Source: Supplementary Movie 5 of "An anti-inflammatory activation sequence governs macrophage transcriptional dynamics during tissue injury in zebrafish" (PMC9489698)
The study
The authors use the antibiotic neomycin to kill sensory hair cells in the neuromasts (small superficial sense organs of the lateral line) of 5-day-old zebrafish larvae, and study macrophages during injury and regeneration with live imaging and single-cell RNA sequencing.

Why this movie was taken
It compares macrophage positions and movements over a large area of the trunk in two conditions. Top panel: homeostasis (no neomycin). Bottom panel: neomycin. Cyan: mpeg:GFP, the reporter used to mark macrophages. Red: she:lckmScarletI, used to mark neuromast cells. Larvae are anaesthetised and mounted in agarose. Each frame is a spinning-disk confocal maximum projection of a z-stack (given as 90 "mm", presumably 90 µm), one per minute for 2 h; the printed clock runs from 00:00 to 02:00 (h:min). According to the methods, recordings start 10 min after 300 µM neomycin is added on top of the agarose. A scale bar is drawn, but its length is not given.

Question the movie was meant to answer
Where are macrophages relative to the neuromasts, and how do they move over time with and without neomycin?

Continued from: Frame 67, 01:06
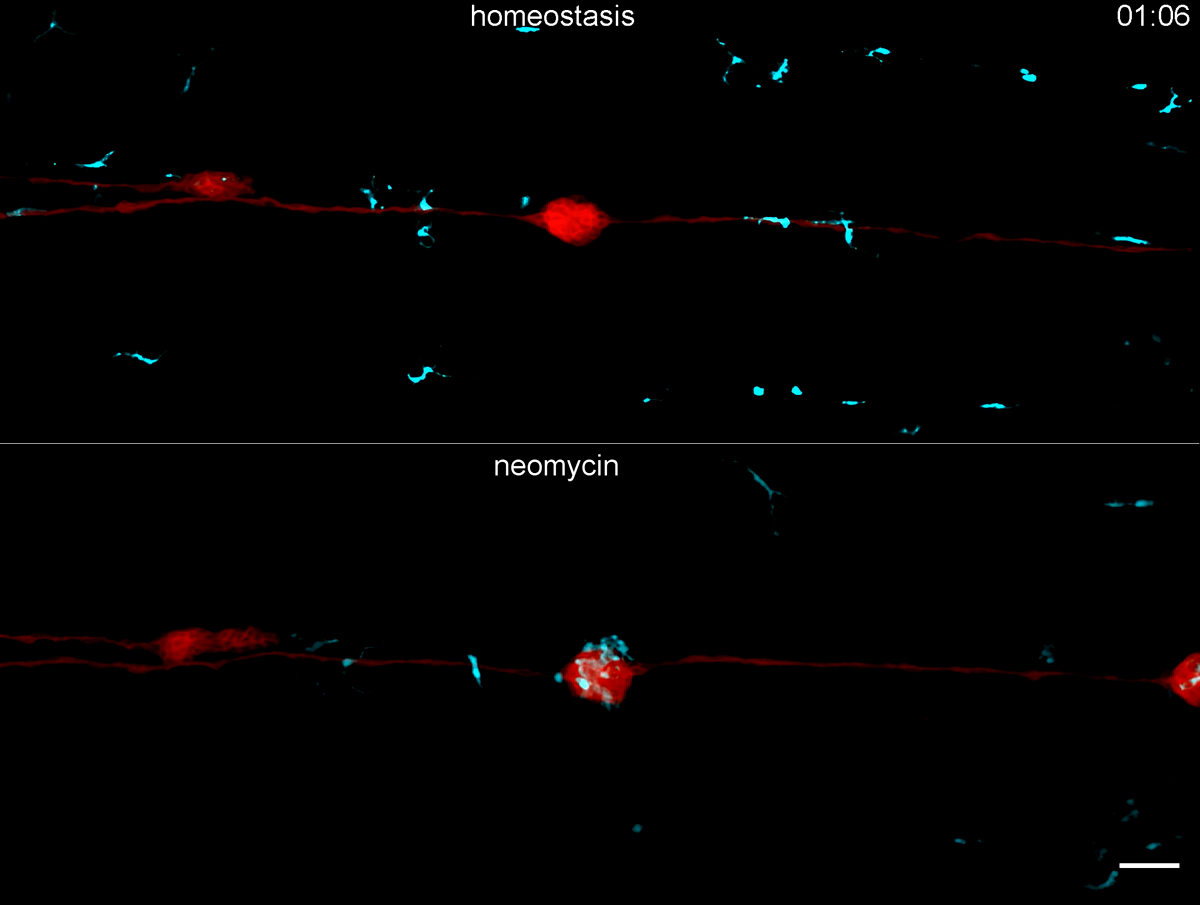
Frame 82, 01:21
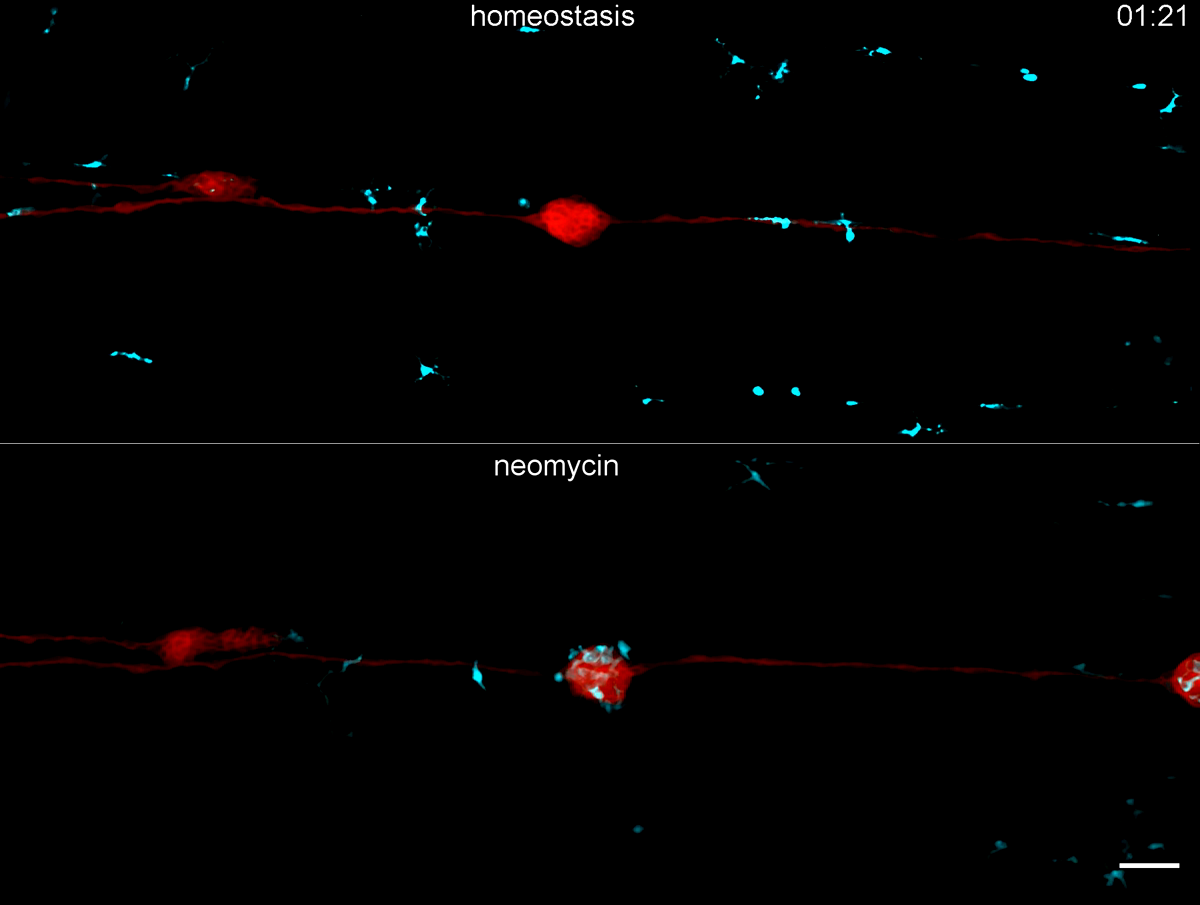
Macrophages on the treated neuromasts are still rearranging at the injury rather than dispersing, about 91 minutes after neomycin. At the central organ, the mpeg:GFP signal bulging past the dorsal edge sends processes outward around 01:14, then pulls in, leaving a fine mesh over the organ and a small compact body at its margin. At the edge neuromast, both dark-centred rings are still present at 01:21, at least half an hour after they appeared, while the signal around them brightens and branches. Long-lived phagosomes holding undigested cargo would explain this, although the cargo is not labelled.

Recruitment is reaching another cell. A small macrophage between the two neuromasts descends to the strand, then from about 01:18 stretches and moves toward the edge organ. Another draws up to the tip of the paired neuromast, which had lost its earlier contact. The rounded neighbour only shortens in place, so its shift toward the central organ has stalled. The distant dorsal macrophage retracts its ventral process by 01:14, suggesting local probing.

Untreated macrophages mostly reshape in place; one small mpeg:GFP spot stays beside the central neuromast without moving onto it.

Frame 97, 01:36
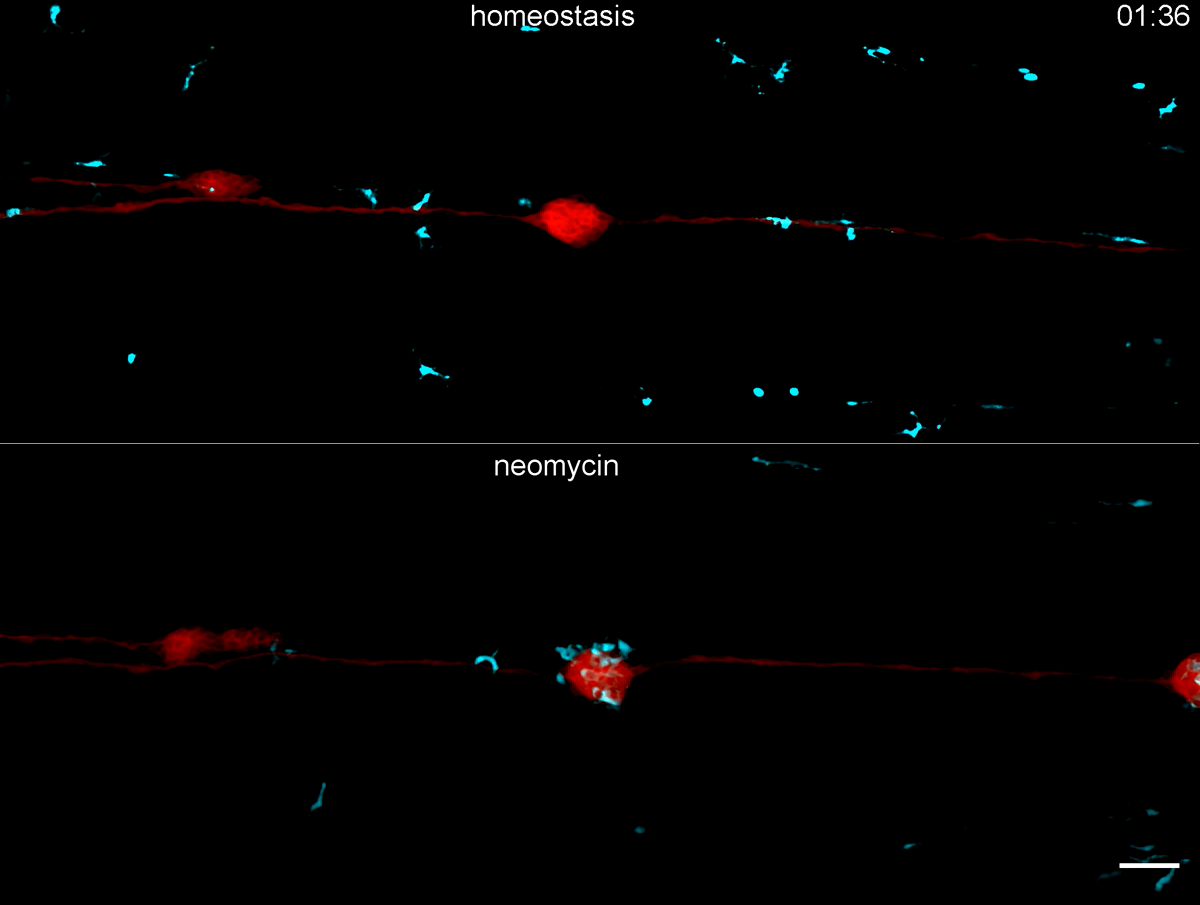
Macrophage signal at the central treated neuromast is separating into a part at its margin and a part over its interior, about 106 minutes after neomycin. From about 01:26, the dorsal mesh gives way to compact mpeg:GFP lobes along and beyond the dorsal edge, probably macrophages pulling partly off the organ, perhaps as dorsal cargo is cleared. Ventrally, signal stays over the organ and closes into a ring by 01:34, consistent with a new or newly visible phagosome, so clearance probably continues there.

Recruitment has not ended. The small macrophage between the neuromasts glides along the strand and reaches the edge organ by about 01:25, covering about one and a half neuromast widths in six minutes, and its signal merges with the cells already there by 01:29. That is roughly 95 minutes after neomycin, so attracting cues probably persist. The rounded neighbour, stalled earlier, arches a process toward the central organ from about 01:34, its body following only slightly. A macrophage farther along the strand leaves instead: it extends a long ventral process, then its body follows off the strand within about ten minutes. Not every nearby cell is therefore captured by the injury cue.

Untreated macrophages reshape, one ventral cell rounding up, while their central neuromast remains unoccupied.

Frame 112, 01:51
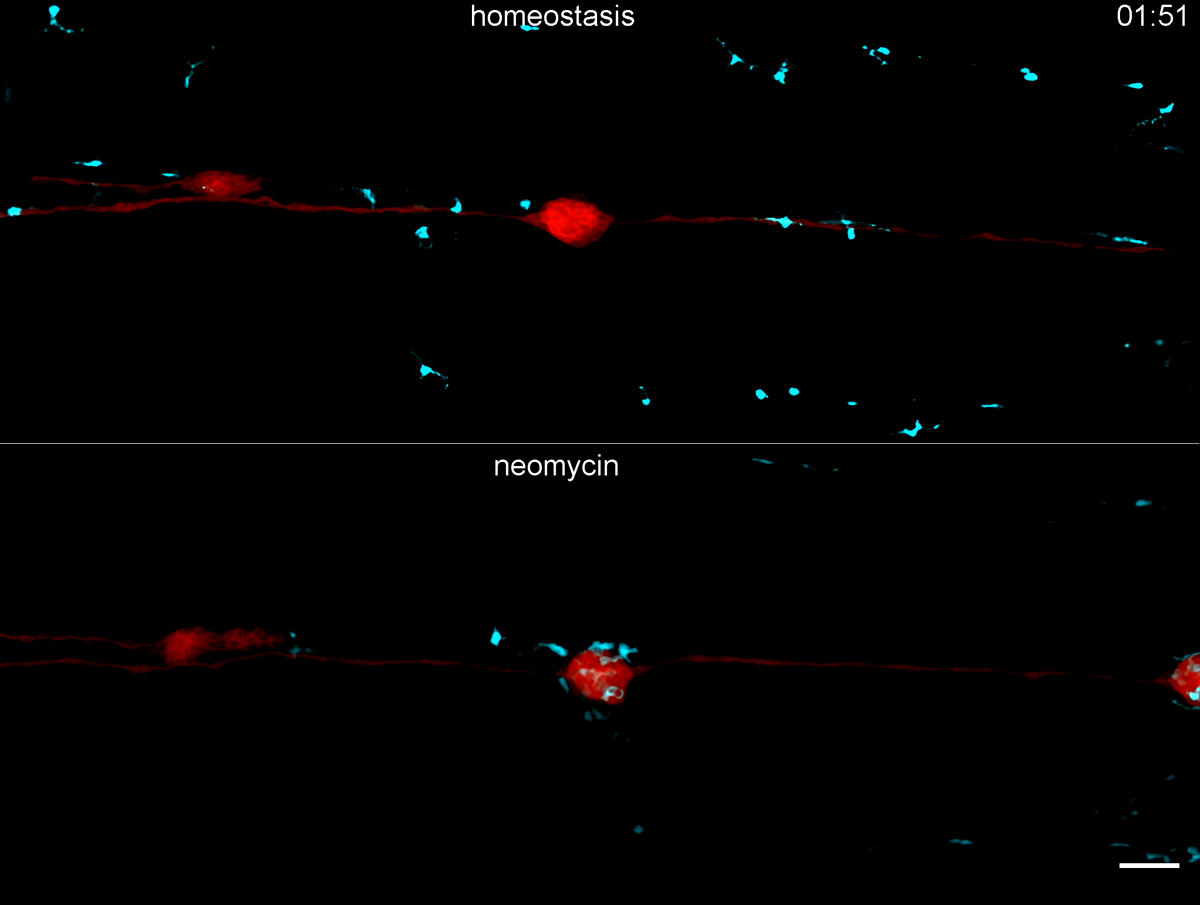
Macrophages are beginning to spread out from the central treated neuromast while some clearance probably continues inside it, about two hours after neomycin. mpeg:GFP signal shifts from the dorsal edge to the strand-side margin by 01:44, then climbs back along it. By 01:51 an elongated body points away from the organ, nearly detached, so this macrophage is probably leaving. Fainter processes also spread beyond the ventral edge. Over the ventral half, the ring seen at 01:34 loses its dark centre by about 01:40 as another dark space opens on the opposite side of the same bright body and stays ringed to 01:51. This could be a second phagosome or the first one shifting through the cell. Falling damage signals or completed engulfment could explain the departure; neither is shown.

The rounded neighbour swings dorsally, leaves the strand by about 01:41 and compacts there, only slightly nearer the organ than before and still off it.

Without neomycin, one macrophage arches, stretches and compacts along the strand, moving about half a neuromast width toward the central organ, which remains unoccupied. Short moves toward a neuromast therefore need no injury; sustained occupation distinguishes the treated organ.

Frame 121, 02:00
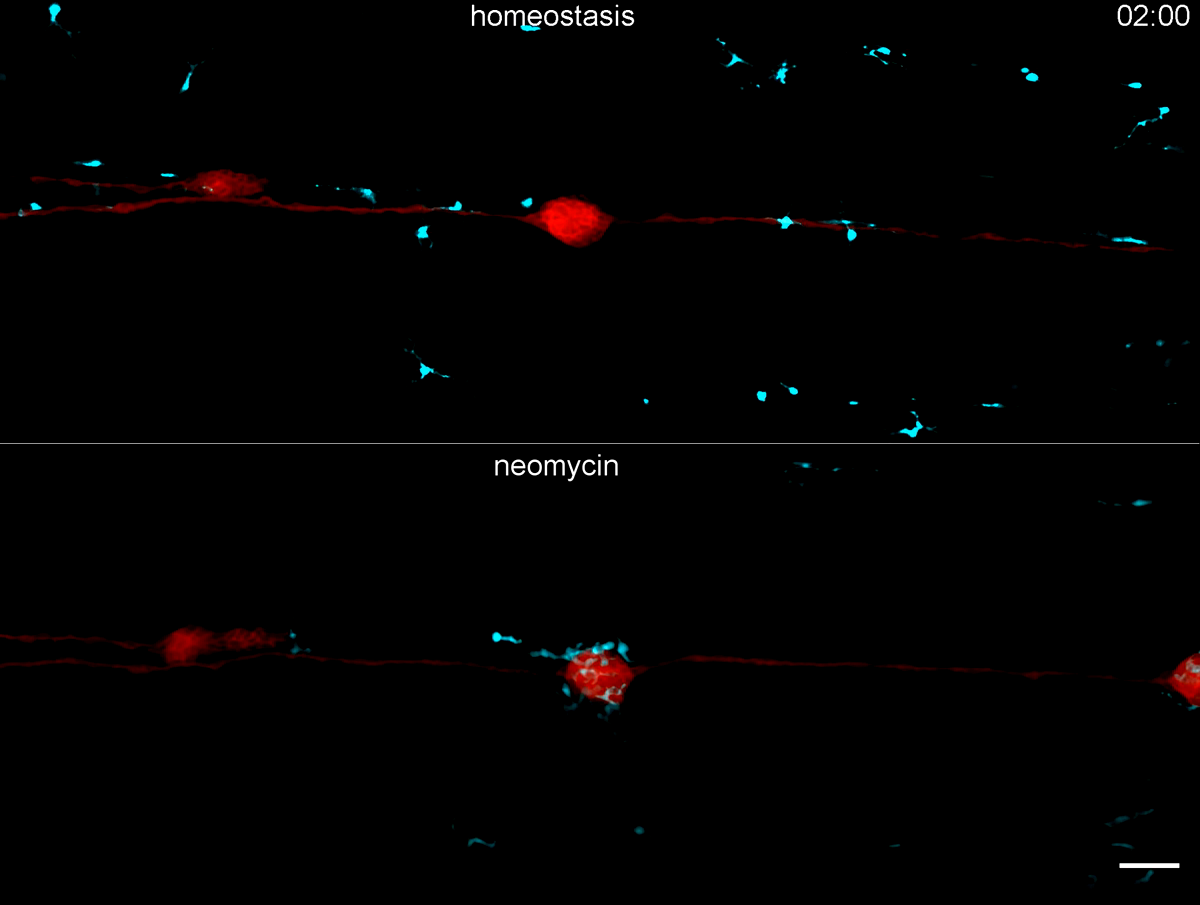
Macrophages remain engaged with the central treated neuromast as the movie ends, 130 minutes after neomycin. The elongated macrophage I called probably leaving did not complete its exit: it arches by 01:54, branches by 01:56, then spreads back until its signal nearly rejoins the dorsal margin. Its neighbour points a process toward the organ from about 01:54, but its body barely moves. Over the ventral half, the mpeg:GFP ring flattens and dims and a branch grows from its base, yet a dark space is still partly enclosed at 02:00, so a shrinking or turning phagosome is likely; digestion is not shown. Signal at the edge neuromast also thins, so its macrophages may be withdrawing, possibly beyond the field.

A distant ventral macrophage glides lengthwise through the trunk rather than toward either organ, supporting local recruitment. Without neomycin, macrophages still stretch along the strand and reshape, but the central neuromast stays unoccupied. The two larvae thus differ less in whether macrophages move than in whether they gather and stay, although two of them cannot measure variability.

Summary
Macrophages patrol along the lateral line and gather where neuromast cells are damaged. At 00:00 both larvae already have macrophages on the strand and touching neuromasts. Without neomycin, the macrophage on the central neuromast leaves by 00:19; others stretch and glide nearby, but that organ stays unoccupied to 02:00. With neomycin, a macrophage beside the central neuromast moves onto it by about 00:13, and at the edge neuromast mpeg:GFP closes into a ring around a dark centre by 00:22. From 00:24 to 00:36, neighbours travel along or beside the strand toward both organs, from up to about three neuromast widths away. By 00:51 several rings lie over the two organs, probably phagocytic cups or phagosomes holding dying hair cells. At the edge organ, ringed dark spaces persist for at least half an hour. A late arrival reaches that organ at about 01:25. From 01:06 to 01:36 the signal on the central organ becomes mesh-like and redistributes, consistent with continued engulfment or digestion. One macrophage stretches off it at 01:51 but spreads back by 02:00, when others remain. Both organs keep their overall form. Distant macrophages mostly probe locally.

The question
The movie answers this partly. In homeostasis, macrophages lie along the strand and scattered through the trunk, reshaping or making short moves; contact with the central neuromast is temporary (00:00, 00:19), then absent (00:51–02:00), while small spots of signal come and go on another neuromast. With neomycin, they start close by, converge from the neighbouring strand mainly between 00:24 and 00:40, and persist over the central and edge neuromasts (00:51, 01:21, 02:00). Signal near the lateral line shifts at similar rates in both larvae for the first half hour, then about 1.6 to 2 times faster with neomycin from 00:30 to 01:00. This includes reshaping as well as travel, and no clear speeding-up of distant cells is resolved in this pair. The clearest difference is sustained local accumulation. One larva per condition, baseline differences between them and no pre-drug frames limit the comparison. Projection cannot prove entry, and neither hair-cell death nor cargo is labelled here. Rings alone are not diagnostic, because untreated macrophages off the neuromasts show them too. In a companion movie with labelled hair cells, however, similar dark vacuoles contain hair-cell material. mpeg:GFP can also mark other immune-like cells.

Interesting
1. The paired neuromasts lose macrophage contact by 00:51 and later gain only a small body at one tip, while the central and edge organs fill; two cells on the strand nearby even shift toward the central organ around 00:30. The paired organs may contain fewer mature, neomycin-sensitive hair cells. The difference is clear here, its cause a guess. Counting hair cells and labelling death in each organ would test it.

2. The strand between the central and edge neuromasts is nearly cleared of macrophages by 00:36 and is not lastingly refilled by 02:00. Several of its cells can be followed onto one organ or the other, so recruitment probably draws on a limited local pool, although other cells could have left the imaged depth. Photoconverting strand macrophages and tracking them for a day would show their fate and replacement.

3. Some compact mpeg:GFP bodies hardly move. In the untreated larva one stays beside the central neuromast for two hours and two lie ventrally; in the treated larva one sits at the strand-side pole of the central organ for about 100 minutes while macrophages move past it. They could be a sedentary subset, another mpeg-expressing cell type, stressed cells or debris. I am confident of the low motility, unsure of identity. A nuclear marker, a second macrophage reporter and a local wound would test this.

